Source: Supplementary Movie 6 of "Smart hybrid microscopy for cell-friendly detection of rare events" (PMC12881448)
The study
The authors build a microscope that watches living COS-7 cells (monkey kidney line) in phase-contrast, a gentle label-free mode. A neural network scores each frame for a chosen event and switches fluorescence on only when the score passes a threshold.

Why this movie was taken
It is an example acquisition in which the network looks for contacts between mitochondria and lipid droplets. Left: phase-contrast (gray), with the above-threshold event score overlaid in orange. Right: TMRE fluorescence (magenta), a dye reporting mitochondrial membrane potential; the panel is black and labelled "inactive" while fluorescence is off. In phase-contrast the paper identifies tubular organelles as mitochondria; small spherical ones can be lipid droplets or lysosomes, and no droplet marker is shown here. One frame per second, printed clock 0 to 31 s (the caption says 31 frames, the file has 32). Widefield, 63x objective. Scale bar 10 µm.

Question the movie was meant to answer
What does mitochondrial membrane potential do around a detected contact with a lipid droplet, and how does the contacting mitochondrion compare with others nearby?

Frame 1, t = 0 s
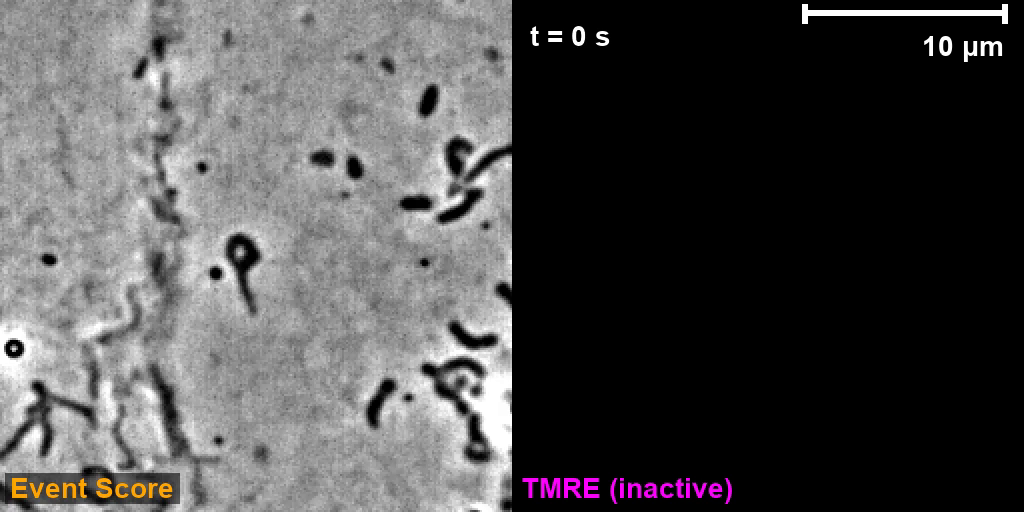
These COS-7 cells are shown through their mitochondria and small spherical organelles, whose density makes them dark in phase-contrast. Mitochondria pump protons across their inner membrane, and the resulting potential drives ATP synthesis. Lipid droplets store neutral lipid; in other cells, mitochondria touching them may burn the released fatty acids or supply ATP for droplet growth, so a contact could go with either a higher or a lower potential. TMRE, a cation that accumulates in polarised mitochondria, will test this once the network detects a contact.

For now the network reports no above-threshold contact and TMRE is off, so the potential is unknown. The mitochondria are mostly separate rods about 1 to 3 µm long, with thinner, branched tubules near a ragged line that is probably a cell border. This fragmented layout suggests a sparse, thin peripheral region, though a shift toward fission could look similar; shape alone does not show that they are depolarised. Near the centre, one mitochondrion is curled into a loop with a straight tail, and a small sphere lies within about half a micrometre of the loop. The two still look separate, making them a candidate pair for contact, but the sphere could be a lipid droplet or a lysosome.

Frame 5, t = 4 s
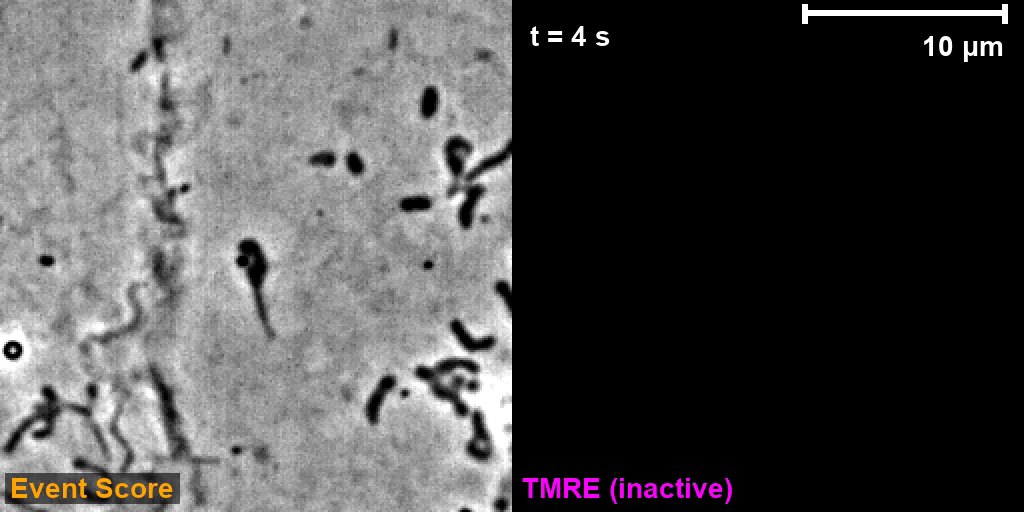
The small sphere has closed in on the looped mitochondrion and stayed against it. It covered about 0.7 µm in the first second, touched the loop by 1 s, then moved more slowly with the mitochondrion through 4 s. Moving together fits a tether between the two organelles, but overlap in projection or confinement in the same spot could look alike, and the sphere's identity is still open.

Meanwhile the mitochondrion changes shape: its loop narrows and its thin tail lengthens slightly, with the tip advancing about 1.5 µm. Motors on microtubules are probably pulling the tail, so the reshaping need not be caused by the sphere. A second sphere offers a contrast: it meets the end of a short rod at 2 s and is apart again by 4 s, so some encounters are brief.

The network has not yet scored either encounter above threshold and TMRE stays off, so the potential at the onset of contact goes unrecorded.

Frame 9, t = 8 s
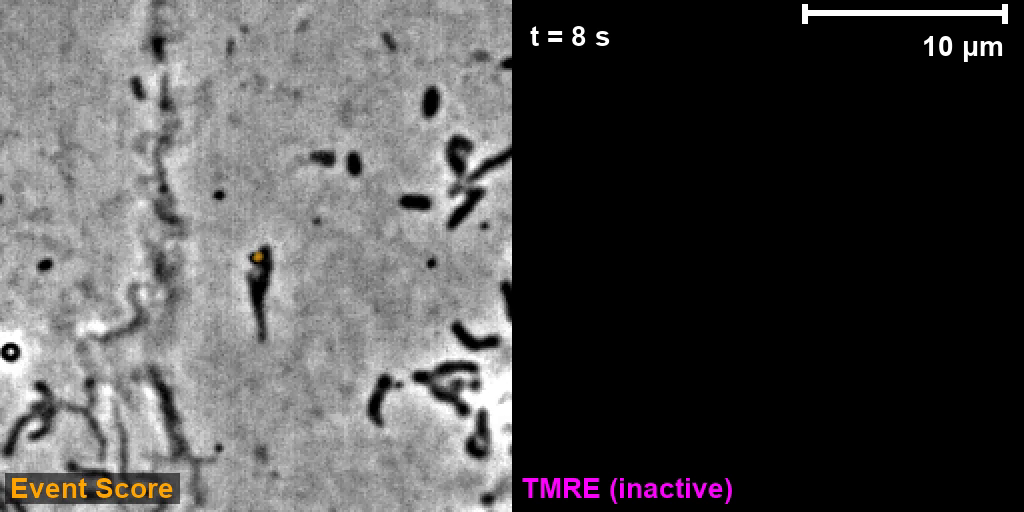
The contact between the sphere and the central mitochondrion has lasted about 7 s and become closer. The pair shifts together as the mitochondrion's loop opens on the sphere's side, becoming a hook by 6 s, with the sphere now pressed under the hooked end. The network marks this junction clearly from 7 s and more strongly at 8 s. A tether or a shared pull from motors could explain the persistence, as could the sphere sitting wedged in the hook's opening. In this projection the curled mitochondrial tip and the sphere have nearly merged, so the score reports a contact-like shape and cannot prove membrane contact or lipid exchange.

The tail swings about half a micrometre between 7 and 8 s, while most of the short rods barely move, so the reshaping is local. Near the cell border, another sphere sits still until 6 s, then leaves, covering over 1 µm in one second, probably carried by motors.

TMRE is still off, so whether the potential changed as the contact formed will remain unknown.

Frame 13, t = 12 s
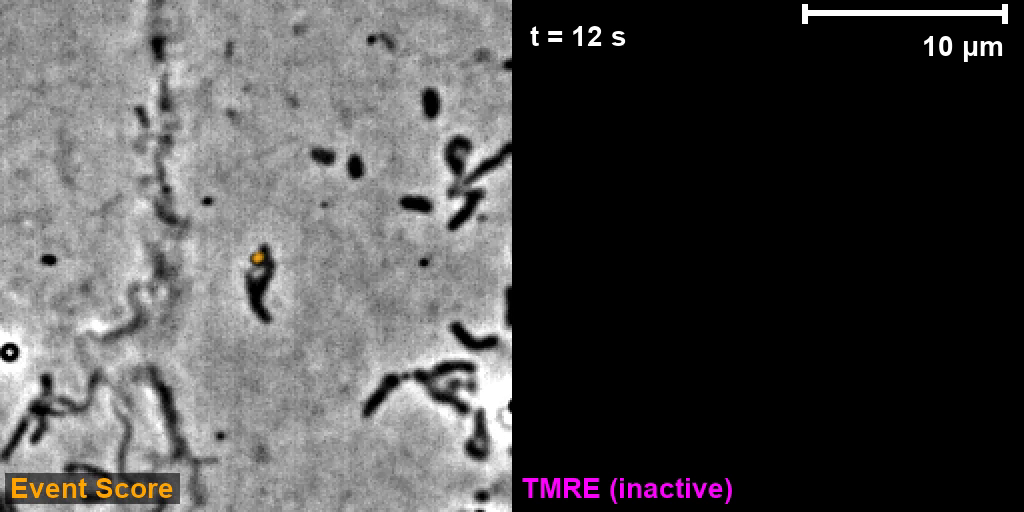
The contact has now lasted about 11 s and holds while the mitochondrion reshapes around it. The tail shortens by about 1 µm, thickens and bends to one side, as if a stretched tubule were relaxing after its pull weakened. The junction barely moves and is marked throughout, and a small gap reopens in the loop just below the sphere. Staying together through this favours a tether over a chance pass, though wedging in the curled end remains possible.

Mitochondria elsewhere remodel without a detected contact. Near the cell border, a thin tubule's end pulls back by 10 s, then folds onto its own network by 12 s, probably after losing an anchor. On the other side, a bent rod straightens toward a branched mitochondrion. The small sphere that earlier met this rod is at its end again at 9 s, and by 12 s lies between the rod and the branched tip. The three form a chain, so the two mitochondria have not clearly met, and this encounter goes unscored.

One short rod is scored only at 10 s, with no clear sphere arriving, so that score is weak evidence of contact. TMRE remains off.

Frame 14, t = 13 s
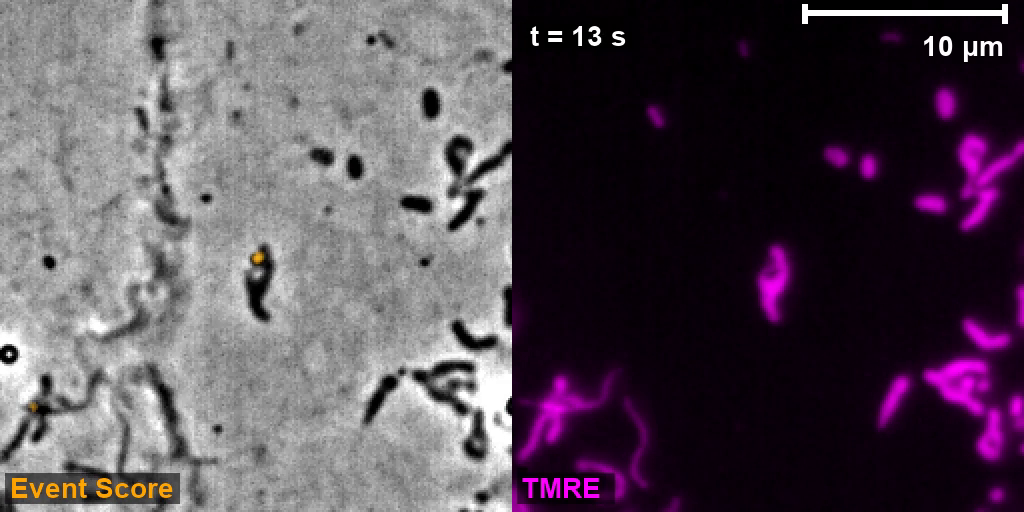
The contacting mitochondrion is well polarised about 12 s into the contact. TMRE, now on for the first time, labels it from hook to tail, with a signal comparable to the branched mitochondria nearby and stronger than several short rods. A contact of this length has therefore not collapsed its potential, but one frame without a pre-contact baseline cannot show a rise or a smaller fall. The body is brightest where it is thick and folded, and widefield adds signal through depth, so this need not mean a higher potential there.

The sphere sits in a notch of much lower TMRE beside the hook. It is therefore unlikely to be a strongly polarised mitochondrial fragment, but blur from the mitochondrion could hide a faint signal of its own, and it could still be a droplet or a lysosome.

TMRE also shows the straightened rod separate from the branched mitochondrion, with a dark, unlabelled dot between them, so fusion is unlikely so far. The ragged line and a thick strand beside the thin tubules lack TMRE, which fits a cell border and a non-mitochondrial or depolarised structure. The network also marks a junction in those tubules, with no clear sphere there, so that score is weak evidence of contact.

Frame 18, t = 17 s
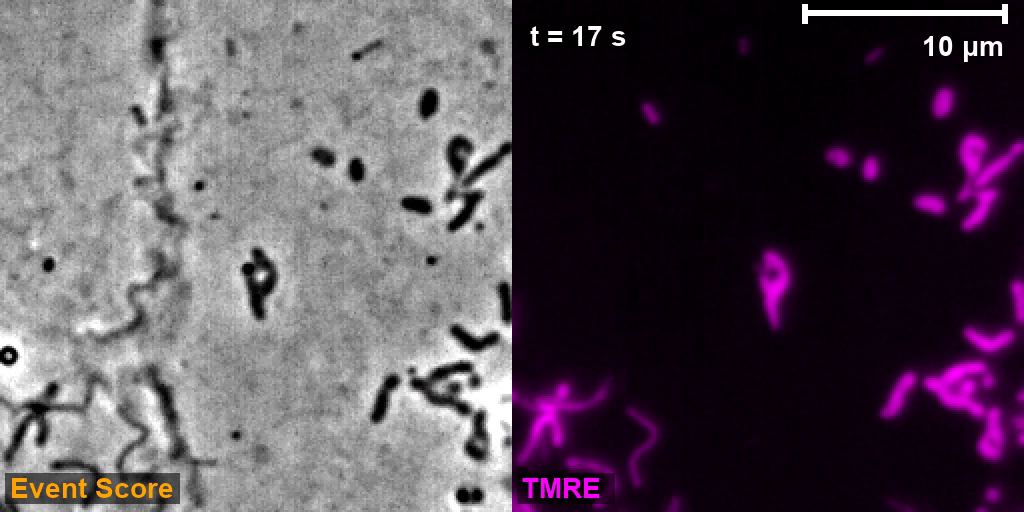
The contacting mitochondrion stays polarised about 16 s into the contact: its TMRE signal shows no clear rise or fall while its loop reopens into a ring with a dark centre and its tail straightens and tapers. The sphere slides about half a micrometre along the mitochondrion by 17 s but stays against it, just as the hooked tip curls over toward it. A flexible attachment would allow this, but the sphere may simply be squeezed out of the hook's narrowing opening. The score drops below threshold from 15 s, so the network is losing a familiar shape and has not shown that the organelles separated. TMRE stays uniform enough that no local depolarisation is visible beside the sphere.

Neighbours also keep their signal while moving. The rod near the branched mitochondrion shortens by about half a micrometre and bends, and the two remain separate. The unlabelled dot between them lies by the rod at 14 s, then touches the branched tip at 15 s, so its contacts are brief. Near the cell border, a folded tubule straightens by 14 s, probably under motor pull. Steady potential during reshaping is therefore not specific to the contact.

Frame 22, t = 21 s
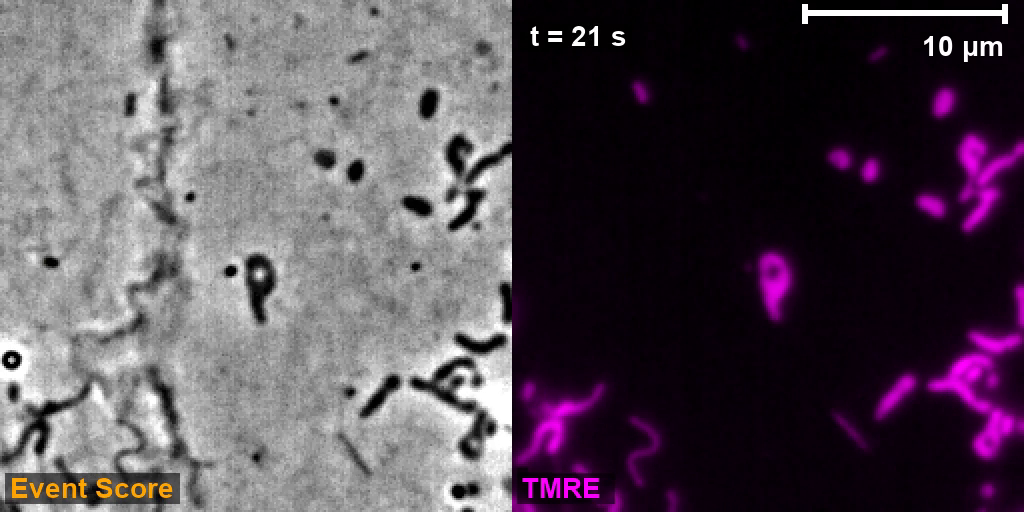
The sphere lets go of the ring-shaped mitochondrion about 17 s after they touched. A narrow gap, near the limit of resolution, opens at 18 s, just as the hook closes into a smooth ring, and widens to nearly half a micrometre by 20 s. A tether may have released, but a weak association ending by chance, or the closing ring displacing the sphere from the hook's opening, would look the same. The score returns at 18 and 19 s while they are already parting, so it marks proximity and shape more than contact.

The mitochondrion's TMRE signal does not visibly change across separation, even as its tail draws out at 18 s and then shortens by about 0.7 µm. This argues against a large, contact-dependent shift in potential. A very faint TMRE signal accompanies the separated sphere. Weak dye uptake or autofluorescence could explain it, and a small, poorly polarised mitochondrial fragment is also possible.

From 19 s, a thin mitochondrion glides lengthwise toward the nearby rod at about 1.5 µm/s, probably motor-driven; its dim TMRE may simply reflect its thinness.

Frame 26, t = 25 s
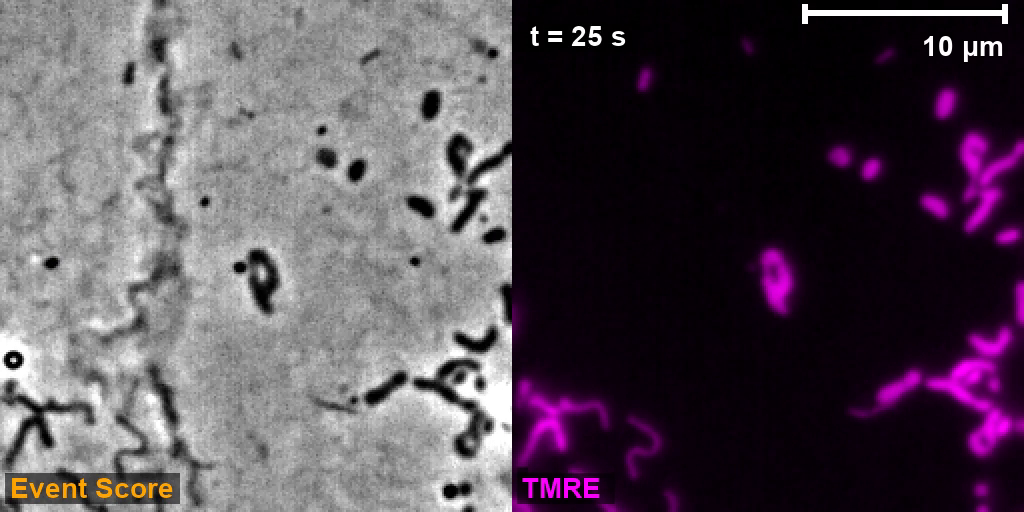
The sphere returns to the mitochondrion it left, so the separation was temporary. Their gap closes gradually after 22 s, and by 25 s they nearly touch at the upper side of the ring. A slack tether that never fully released could produce this, as could local wandering of the sphere. The faint TMRE signal moves with the sphere, so it probably belongs to it, but its identity is still open. The score returns at 23 and 24 s on the ring's bend, then vanishes as the pair gets closest, suggesting that the curled shape itself drives some of the score.

The mitochondrion keeps its TMRE signal through the re-approach while its ring elongates and its tail curves, again arguing against a large potential change.

Nearby, the thin mitochondrion swings round until its end almost meets the rod, as an unlabelled sphere also reaches that end. TMRE looks nearly continuous there at 25 s, but widefield blur cannot distinguish apposition from fusion. Near the cell border, a tubule tip folds down within about a second, probably after losing a pull or anchor.

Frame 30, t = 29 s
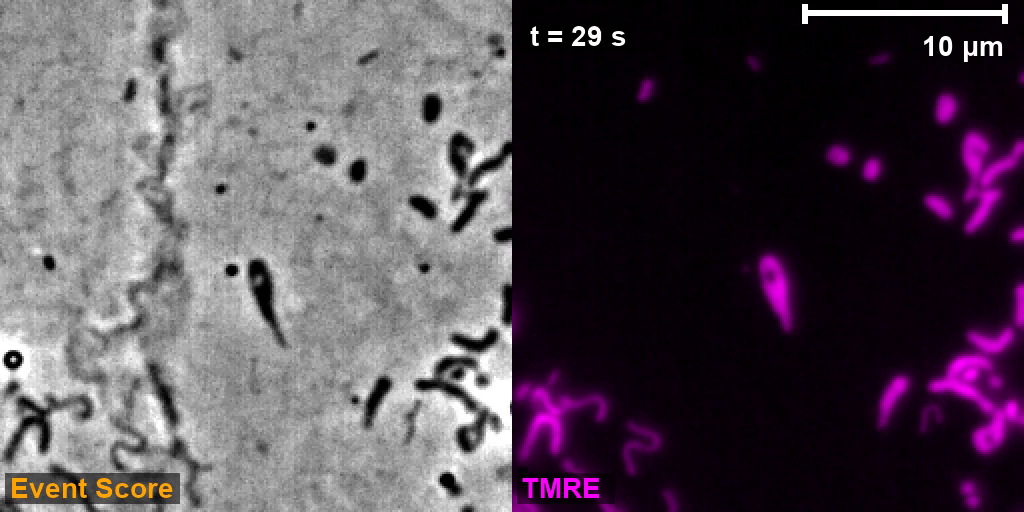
The sphere's return does not become a lasting contact. It stays close to the ringed mitochondrion until 28 s, then withdraws, leaving a gap of about half a micrometre by 29 s. This favours a weak or released association over a tight tether. Meanwhile the ring narrows and a tail over 1 µm longer draws out from its opposite end, mostly within a second after 26 s, probably under motor pull. TMRE remains strong, dimmer only where the tail is drawn thin, so neither the stretch nor the separation causes a clear loss of potential. TMRE is evidently captured slightly after phase-contrast, since it already shows the long tail at 26 s; its shorter tail at 29 s may therefore be the start of a recoil.

The network flags the mitochondrion only briefly, at 27 s, and at the same moment flags the rod, where the thin mitochondrion slides along it and an unlabelled sphere lies near its end. The thin mitochondrion is free beyond the rod by 29 s. Their nearly continuous TMRE at 25 s was therefore probably apposition, not stable fusion; the thin one stays dim, giving no sign of equalised potential. The rod bends, straightens and swings away from the branched mitochondrion, with its TMRE retained.

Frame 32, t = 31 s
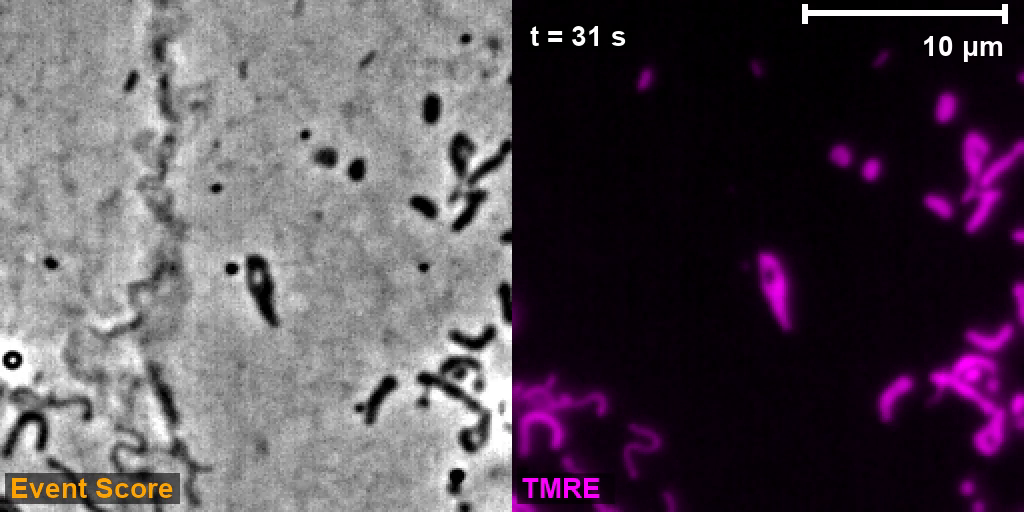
The ringed mitochondrion ends the movie polarised and still separate from its former partner sphere. Its tail recoils by nearly 1 µm between 29 and 30 s, as if motor pull had weakened, and the hole in its ring widens again. Its TMRE holds through the recoil, and the sphere stays nearly half a micrometre away with its own very faint signal.

The thin mitochondrion folds from a strand into an arch, then probably into a compact bead linked to the branched mitochondrion by a fine stalk. It keeps some TMRE, but fusion and apposition remain indistinguishable. The nearby rod bends as the unlabelled sphere appears to touch its end, unscored and without visible TMRE loss.

Overall, contact and separation bring no large potential change distinct from neighbours. Without a pre-contact baseline or droplet marker, subtler or droplet-specific effects remain unresolved.

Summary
Mitochondria in this thin part of a COS-7 cell keep a proton gradient across the inner membrane while they are moved and reshaped, probably by motors. One looped mitochondrion meets a small sphere at about 1 s and stays against it until about 17 s. Over that time its loop opens into a hook with the sphere in the opening, its tail shortens, and the hook curls back toward a ring. The network marks the junction from 7 s, and TMRE comes on at 13 s, showing this mitochondrion polarised from hook to tail. The sphere begins to separate at 18 s as the ring closes, is nearly half a micrometre away by 20 s, returns close to the ring from 24 to 28 s, then withdraws to about half a micrometre from 29 to 31 s. This suggests a flexible or weak association, though chance confinement, or wedging in the hook until the ring closed, remains possible. The tail lengthens after 26 s and recoils by 30 s. TMRE stays strong throughout. Neighbours also stay polarised as they bend, and a thin, dim mitochondrion slides past a rod and folds up beside a branched mitochondrion.

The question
The movie answers this partly. The mitochondrion is polarised late in contact (13 to 17 s), after separation (18 to 21 s), during re-approach (25 s) and when apart again (29 to 31 s), with no TMRE step and no visible local loss beside the sphere. Its total TMRE signal stays within about 5% from 13 to 31 s, and two isolated short rods are similarly steady. Its signal resembles that of thick, branched neighbours and exceeds that of several short rods, but thickness and folding could explain this. The frames from 0 to 12 s carry no TMRE, so the effect of contact onset is unknown. Small or brief changes could escape detection or TMRE's response. The sphere is not confirmed as a lipid droplet: the scored sphere in the paper's Supplementary Movie 1 carries a droplet marker, but here the network also scores places with no clear sphere. This is one contact.

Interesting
First, the sphere carries a very faint TMRE signal, roughly a tenth of the mitochondrion's peak, that follows it after separation and remains at 25 and 31 s. Two similar spheres away from mitochondria show almost none, so it is not shared by all spheres. It could be weak dye uptake, autofluorescence of this one sphere or a poorly polarised mitochondrial fragment. I am fairly sure of the signal and unsure of its source. Droplet, lysosome and outer-membrane markers, plus an uncoupler and a dye-free control, would separate these.

Second, the curled mitochondrion opens and closes its loop and extends and recoils its tail within seconds while polarised. This could reflect motor pull against an elastic tubule or an anchor. The reshaping is clear and the cause a guess. Labelling microtubules and ER, then acutely disrupting microtubules, would test it.

Third, the thin mitochondrion nearly joins a rod at 25 s, slides free by 29 s, then appears to compact against the branched mitochondrion. It may be meeting partners without fusing. I am moderately sure about the rod and unsure about the final junction. Photoactivated matrix GFP would reveal content sharing.

